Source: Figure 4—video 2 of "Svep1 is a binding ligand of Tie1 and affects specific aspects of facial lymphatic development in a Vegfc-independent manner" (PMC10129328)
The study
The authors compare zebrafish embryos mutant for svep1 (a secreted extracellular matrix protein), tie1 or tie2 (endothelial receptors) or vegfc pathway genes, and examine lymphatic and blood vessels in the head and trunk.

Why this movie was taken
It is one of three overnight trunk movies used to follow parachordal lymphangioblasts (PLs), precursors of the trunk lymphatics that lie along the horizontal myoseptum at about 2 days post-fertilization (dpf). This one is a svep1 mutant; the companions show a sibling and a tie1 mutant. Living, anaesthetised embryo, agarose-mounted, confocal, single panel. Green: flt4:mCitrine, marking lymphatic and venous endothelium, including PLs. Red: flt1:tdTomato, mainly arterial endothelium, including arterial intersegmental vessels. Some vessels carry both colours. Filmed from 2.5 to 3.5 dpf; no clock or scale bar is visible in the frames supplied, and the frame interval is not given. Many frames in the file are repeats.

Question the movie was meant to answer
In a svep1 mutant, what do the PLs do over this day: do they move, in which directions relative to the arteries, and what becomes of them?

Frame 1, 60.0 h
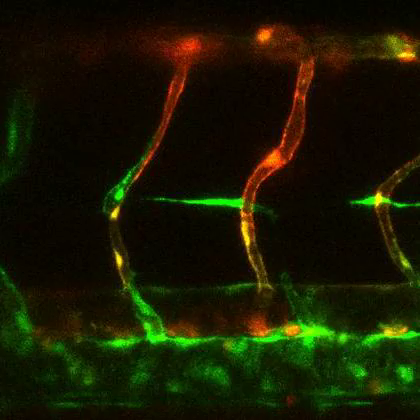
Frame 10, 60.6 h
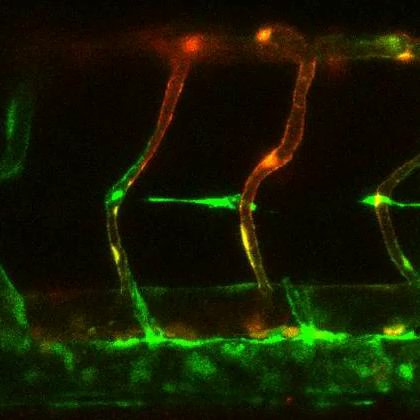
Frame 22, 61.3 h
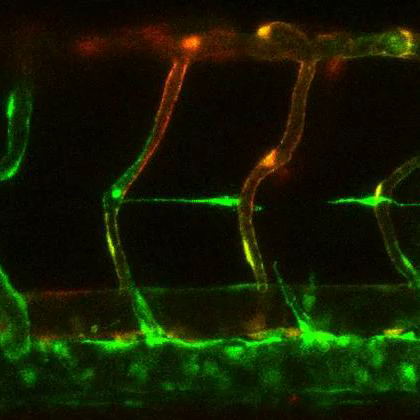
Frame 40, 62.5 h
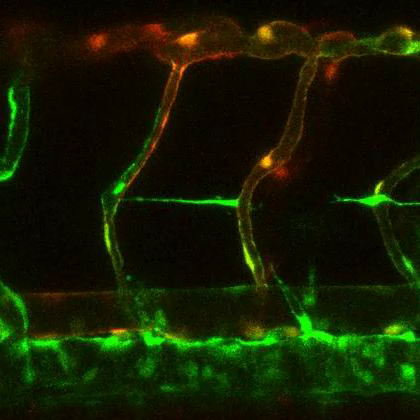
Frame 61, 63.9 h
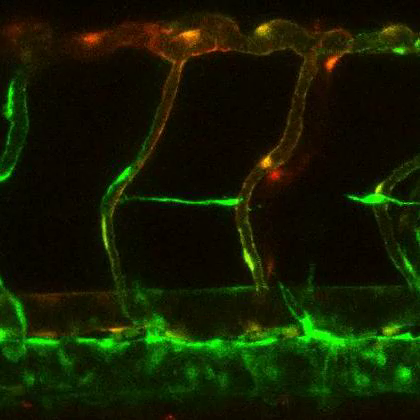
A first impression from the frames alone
A svep1-mutant PL leaves its artery and walks along the myoseptum to another vessel. Seen: the PL keeps a long process along the myoseptum for hours. Its body then slides into that process (about 66.7-70.5 h), its rear releases from the artery, and after a second advance the body sits on the neighbouring vessel by about 77 h. Established: wild-type PLs normally use arteries as dorsal or ventral tracks. Inference: motility and axial guidance work, while recognition of or adhesion to the artery fails. Moving off an artery differs from simple arrest and may separate Svep1 function from general motility.

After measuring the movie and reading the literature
Mutant lymphatic precursor moves between arteries without climbing
In one zebrafish embryo lacking Svep1, one lymphatic precursor cell let go of one artery, crawled sideways to the next and settled there without climbing it, a single-cell view of the defect the authors already describe.

What cannot be tested comes first: one svep1 movie shows two PLs, and only one of them does this. There is no z-stack, nuclear marker or rescue, so contact in depth and cause are open, and no rate can be compared with siblings.

Trunk lymphatic precursors (PLs) first lie along the horizontal myoseptum, then climb or descend on intersegmental arteries. In this svep1 mutant one PL stays against the middle artery for more than six hours, with a long process along the myoseptum. Between 66.6 and 68.0 h its thick body shifts about 60 px (roughly 36 um), and its rear comes away at 67.4-67.7 h. Its front crosses the left vessel at about 72 h and its body is there by 77 h. The vessels shift only a few pixels overall. The second PL, at the right vessel, stays for the whole movie.

The new vessel is probably an artery: its red fraction ends close to that of the middle artery, and the venous sprout at its base separates early. The cell remains there about seven hours and does not climb. The same measure detects climbing in the sibling, so this negative is informative. Waiting at one artery and then settling on the next does not look like lost recognition or adhesion, so that part of the first reading is unsupported. Failure to turn and climb fits better.

A complete transfer is absent at the three sibling and three tie1 PL sites. Yet myoseptal movement is not unique to svep1: one tie1 body between vessels moves to the middle artery, another slides along the myoseptum and returns (images), and a thick sibling segment is drawn onto an artery. Published sibling tracks also run far along the myoseptum, some before rising. Going the other way, a few published svep1 tracks do climb.

The paper already holds the main result. Figure 4E-H shows this embryo, with the PL moved from the middle to the left vessel, labelled as failed arterial migration. Its text reports normal velocity and distance with reduced dorsal and ventral movement. Because leading edges were tracked, rear release and dwell time are unmeasured; that is the only remaining gap. Arterial and chemokine guidance of these cells is established background. I judge the observation real, the mechanism only partly supported, and the finding in essence published.

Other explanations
(1) Loss of adhesion to or recognition of arteries causes release. For: full release in 1 of 2 svep1 PLs and 0 of 6 PL sites in the other movies; against: long dwell at both vessels, second svep1 PL does not leave, and a tie1 body that slid away came back; ~10%. Sample far too small for a rate comparison. (2) The sideways step itself is ordinary myoseptal migration, also made by siblings. For: sibling segment drawn onto an artery, sibling tracks running far along the myoseptum, some then rising; against: no complete transfer in the sibling movie, and the plots do not mark arteries or rears; ~60%. It is compatible with the best explanation. (3) Delay rather than failure to climb: the movie stops at 3.5 dpf; ~15%, not excluded. (4) Overlap in projection, PL never touching the first artery: z not supplied; ~15%, not excluded. (5) Drift or splicing: rejected. Rivals overlap, so figures do not sum to 100%.

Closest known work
Nearest, opened: PMC10129328 (source): same embryo, same conclusion of preserved movement without arterial climbing; left as new is only the description of rear release and transfer by one cell. PMC9042226 (opened in passages): states PLs remain at the myoseptum in mutants lacking arterial intersegmental vessels (citing Bussmann 2010), and that Cxcr4 inhibition gives more filopodia, also lateral; same theme of motile but misdirected cells, no svep1 and no transfer in passages read. PMC10281526 (opened in passages): Polydom promotes LEC migration through Tie1; no PL tracking found. PMC13722417 (opened in passages): SVEP1-ANG2-TIE1 binding; mentions reduced PL number. PMC7904002 (opened in passages): secondary sprouting, no matching event. PMC8205915: searched for matching words, no match. Karpanen 2017, Bussmann 2010, Cha 2012: not found in searches, not opened.

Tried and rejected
Drift (cumulative red shift 4-7 px in svep1). Splicing (88 distinct images, gradual path). Connected-component edges: unstable where the thin process breaks off (front jumps at frame 108), so thickest-body position was used. Early automatic left-vessel positions were noisy (103-115). Automatic gap peaks in sibling and tie1 were dominated by vessel-side signal; replaced by peak lists plus inspection. Climb measure in tie1 is confounded by green vessel and sprout signal (128-204 early, 44-152 later), so it is not used for tie1. A full-width peak search for the tie1 right-hand body followed vessel overlap and showed little movement (351->334 while the artery moved 366->355), so that excursion rests on images and the a check kymograph.

